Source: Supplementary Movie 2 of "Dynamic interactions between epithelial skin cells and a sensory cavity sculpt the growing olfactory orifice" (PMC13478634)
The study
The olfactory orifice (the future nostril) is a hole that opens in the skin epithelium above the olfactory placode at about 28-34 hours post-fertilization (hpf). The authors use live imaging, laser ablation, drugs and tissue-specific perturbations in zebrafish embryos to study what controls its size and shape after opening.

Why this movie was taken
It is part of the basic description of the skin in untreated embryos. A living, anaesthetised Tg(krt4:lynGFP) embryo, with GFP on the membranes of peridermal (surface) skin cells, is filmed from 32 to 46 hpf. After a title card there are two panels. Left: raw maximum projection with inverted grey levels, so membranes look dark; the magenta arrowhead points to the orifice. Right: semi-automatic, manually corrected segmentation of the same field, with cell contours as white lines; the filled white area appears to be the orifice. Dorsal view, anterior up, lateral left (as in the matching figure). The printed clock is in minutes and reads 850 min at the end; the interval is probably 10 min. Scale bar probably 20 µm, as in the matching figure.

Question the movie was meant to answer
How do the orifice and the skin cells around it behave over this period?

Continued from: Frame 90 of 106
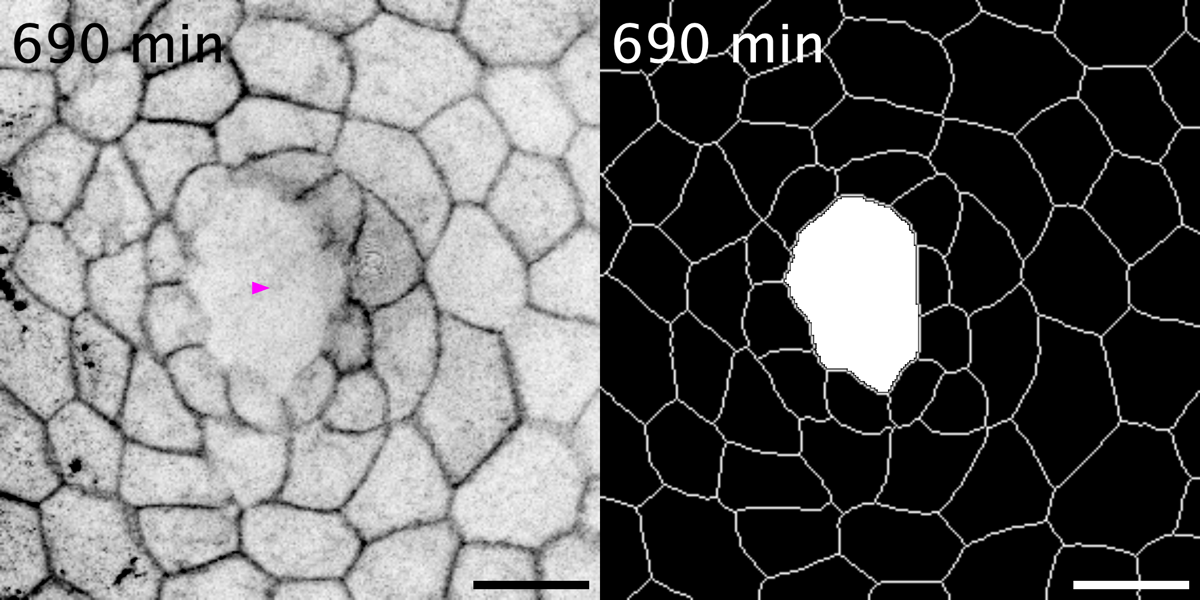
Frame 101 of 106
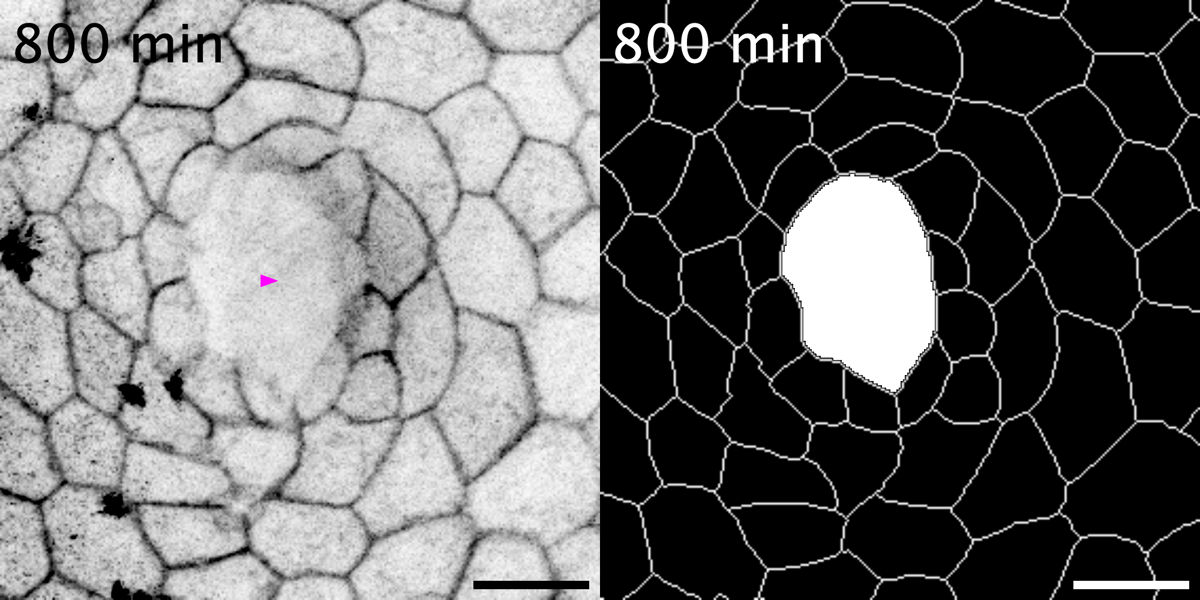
The skin carries on opening the orifice, and the sheet around it moves along with the rim. The opening grows from about 34 by 23 to 38 by 27 µm, roughly 30% more area, with width and length fluctuating by a micrometre or two and most lengthening after 770 min. Measured against distant skin, which shifts anteriorly and medially by about 1–1.5 µm, all four edges move outward by roughly 1.5–2.5 µm, the anterior tip most. The cells next to the rim move out by about as much, and rim cells grow slightly rather than thin. The gain therefore comes largely from displacement and stretch of the sheet, as would fit head growth, spreading of the daughter cells or pull from outside the rim, though force is unmeasured.

No clear rim division accompanies this growth, so division is not needed at the moment of each expansion. The outline is smooth at 730 and 800 min but angular at 740 and 780 min, so lasting rounding is not shown. One row back on the anterolateral side, a faint rounded outline lies within a peridermal cell and contracts; it may be a cell beneath or leaving the sheet.

The dense patches, now more numerous laterally and posterolaterally, cross cell borders and shift between times; they are probably pigment cells or wandering phagocytes rather than the puncta that preceded divisions.

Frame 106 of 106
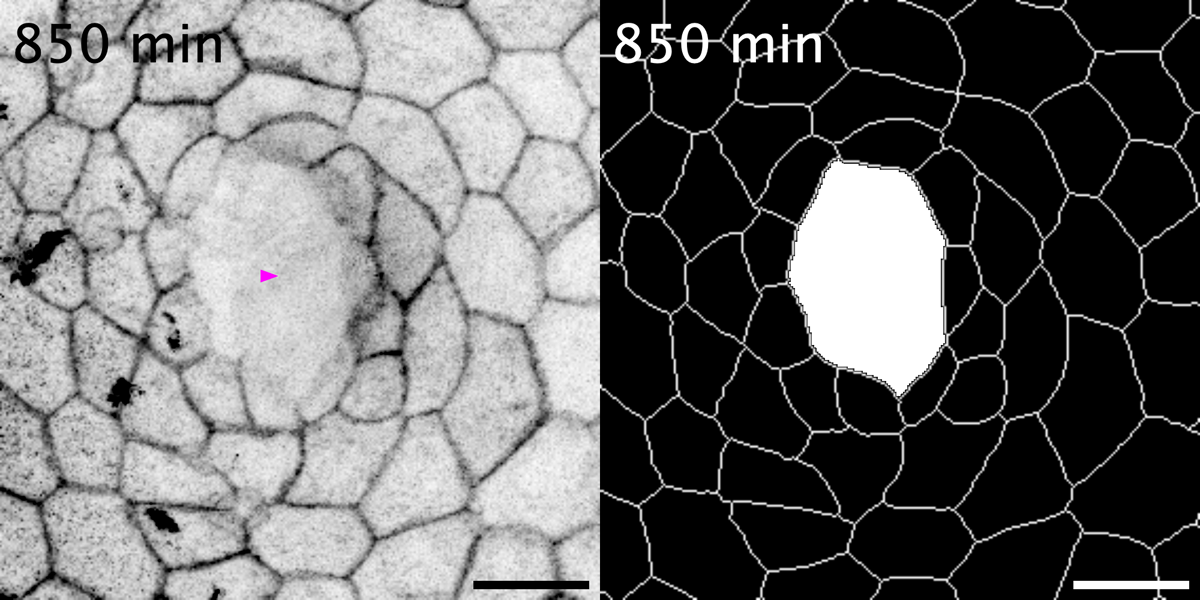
The periderm ends the movie with the orifice still enlarging, at least as fast as before. It lengthens from about 38 to 40–41 µm and its area grows by about a tenth in 50 min, while its width fluctuates around 26–29 µm. The anterior edge advances about 2.5 µm against distant skin and the cells ahead of it only about 1 µm, so the anterior rim cell narrows, unlike the shared movement of rim and sheet seen earlier. There is no sign of a plateau by 46 hpf.

Medially, a small rim cell is traced as longer along the gap only at 850 min, displacing the rounded cell behind it; the membranes there hardly change, so this is more likely uncertainty over overlapping edges than a neighbour exchange. No division is evident. The dense patches shift by several micrometres, change shape and split within 10–20 min beside the lateral rim; such movement suits motile phagocytes as well as pigment cells, and no marker separates them.

Overall, after an early dip, the orifice roughly doubled in length and width, a sixfold gain in area. This argues against wound-like closure and suggests sustained rim remodelling, but the forces remain unmeasured.

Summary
The periderm seals the embryo yet keeps a living-edged hole over each olfactory placode, probably by balancing tension and cell rearrangement at the rim against stretch of the surrounding skin and pull from below. At 0 min (32 hpf) the orifice was already open, about 19 by 12 µm. It lost half its area by 50 min, with an angular, changing outline, and had regained it by 170–190 min. It then enlarged in uneven steps, to about 20 by 15 µm at 310 min, 30 by 20 µm at 550 min and roughly 41 by 27 µm at 850 min, six times the starting area and without a plateau. Skin cells near the rim divided repeatedly from the start; between about 480 and 600 min nearly every cell on the border divided, leaving about ten smaller rim cells in place of six. Daughters I could follow stayed in the sheet, and many spread. After 700 min the skin around the hole moved outward with the edge, adding sheet displacement to rim remodelling. More distant cells mostly kept their neighbours.

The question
The movie answers the descriptive question well for this one embryo. The orifice does not heal like a wound: after an early dip (frames 21–26) and recovery (to about frame 40), it expands roughly twofold in length and width over its starting size (frames 41–106), staying longer from anterior to posterior. Skin cells divide, including at the rim (frames 33–34, 68–76 and 78–81), spread and locally rearrange while the distant sheet stays coherent. The cause is answered only partly: expansion occurs with and without visible divisions, and lynGFP shows neither force, myosin nor the placode. In the paper's companion movie of an embryo treated with the MEK inhibitor PD184352, the orifice instead shrinks to a pore a few micrometres wide within 6 h although nearby skin cells still divide, so division alone does not open it. Another companion movie shows a myosin ring in the upper cavity that parts when cut at 32 hpf, so tension beneath the skin is plausible. Faint, overlapping rim membranes make brief outline changes unreliable.

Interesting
First, dense lynGFP puncta preceded several divisions, after which daughters often barely touched as neighbours pushed between them (frames 23–28, 46–52). Endosomes may gather at spindle poles, as RAB5 endosomes do in human cells [PMC6163544], and the intrusion may add neighbour exchange near the orifice. I am fairly sure of the sequence, not its mechanism; histone and Rab markers, plus division block, would test it.

Second, five of the six rim cells divided within about two hours (frames 68–81; the posterior one is least certain). The rim may share a growth or stretch signal, or this may be chance in one embryo; counting rim and distant divisions in several embryos, with rim-restricted division block, would test it.

Third, growth was directional: against distant skin the anterior edge advanced most from 310 to 420 min while the medial edge did not (frames 52–63), but after 690 min all sides moved outward (frames 90–101). Force or stiffness may differ around the rim and change with time. Confidence is moderate because the field shifts; registration to skull or placode landmarks and sector-by-sector laser cuts would test it.

Fourth, anterior and medial rim cells became curved crescents with overlapping membranes (frames 76, 106). They may form an inward-sloping lip, or be stretched around the hole. Confidence is low from a projection; optical cross-sections with myosin and basal-epidermis markers would separate these.

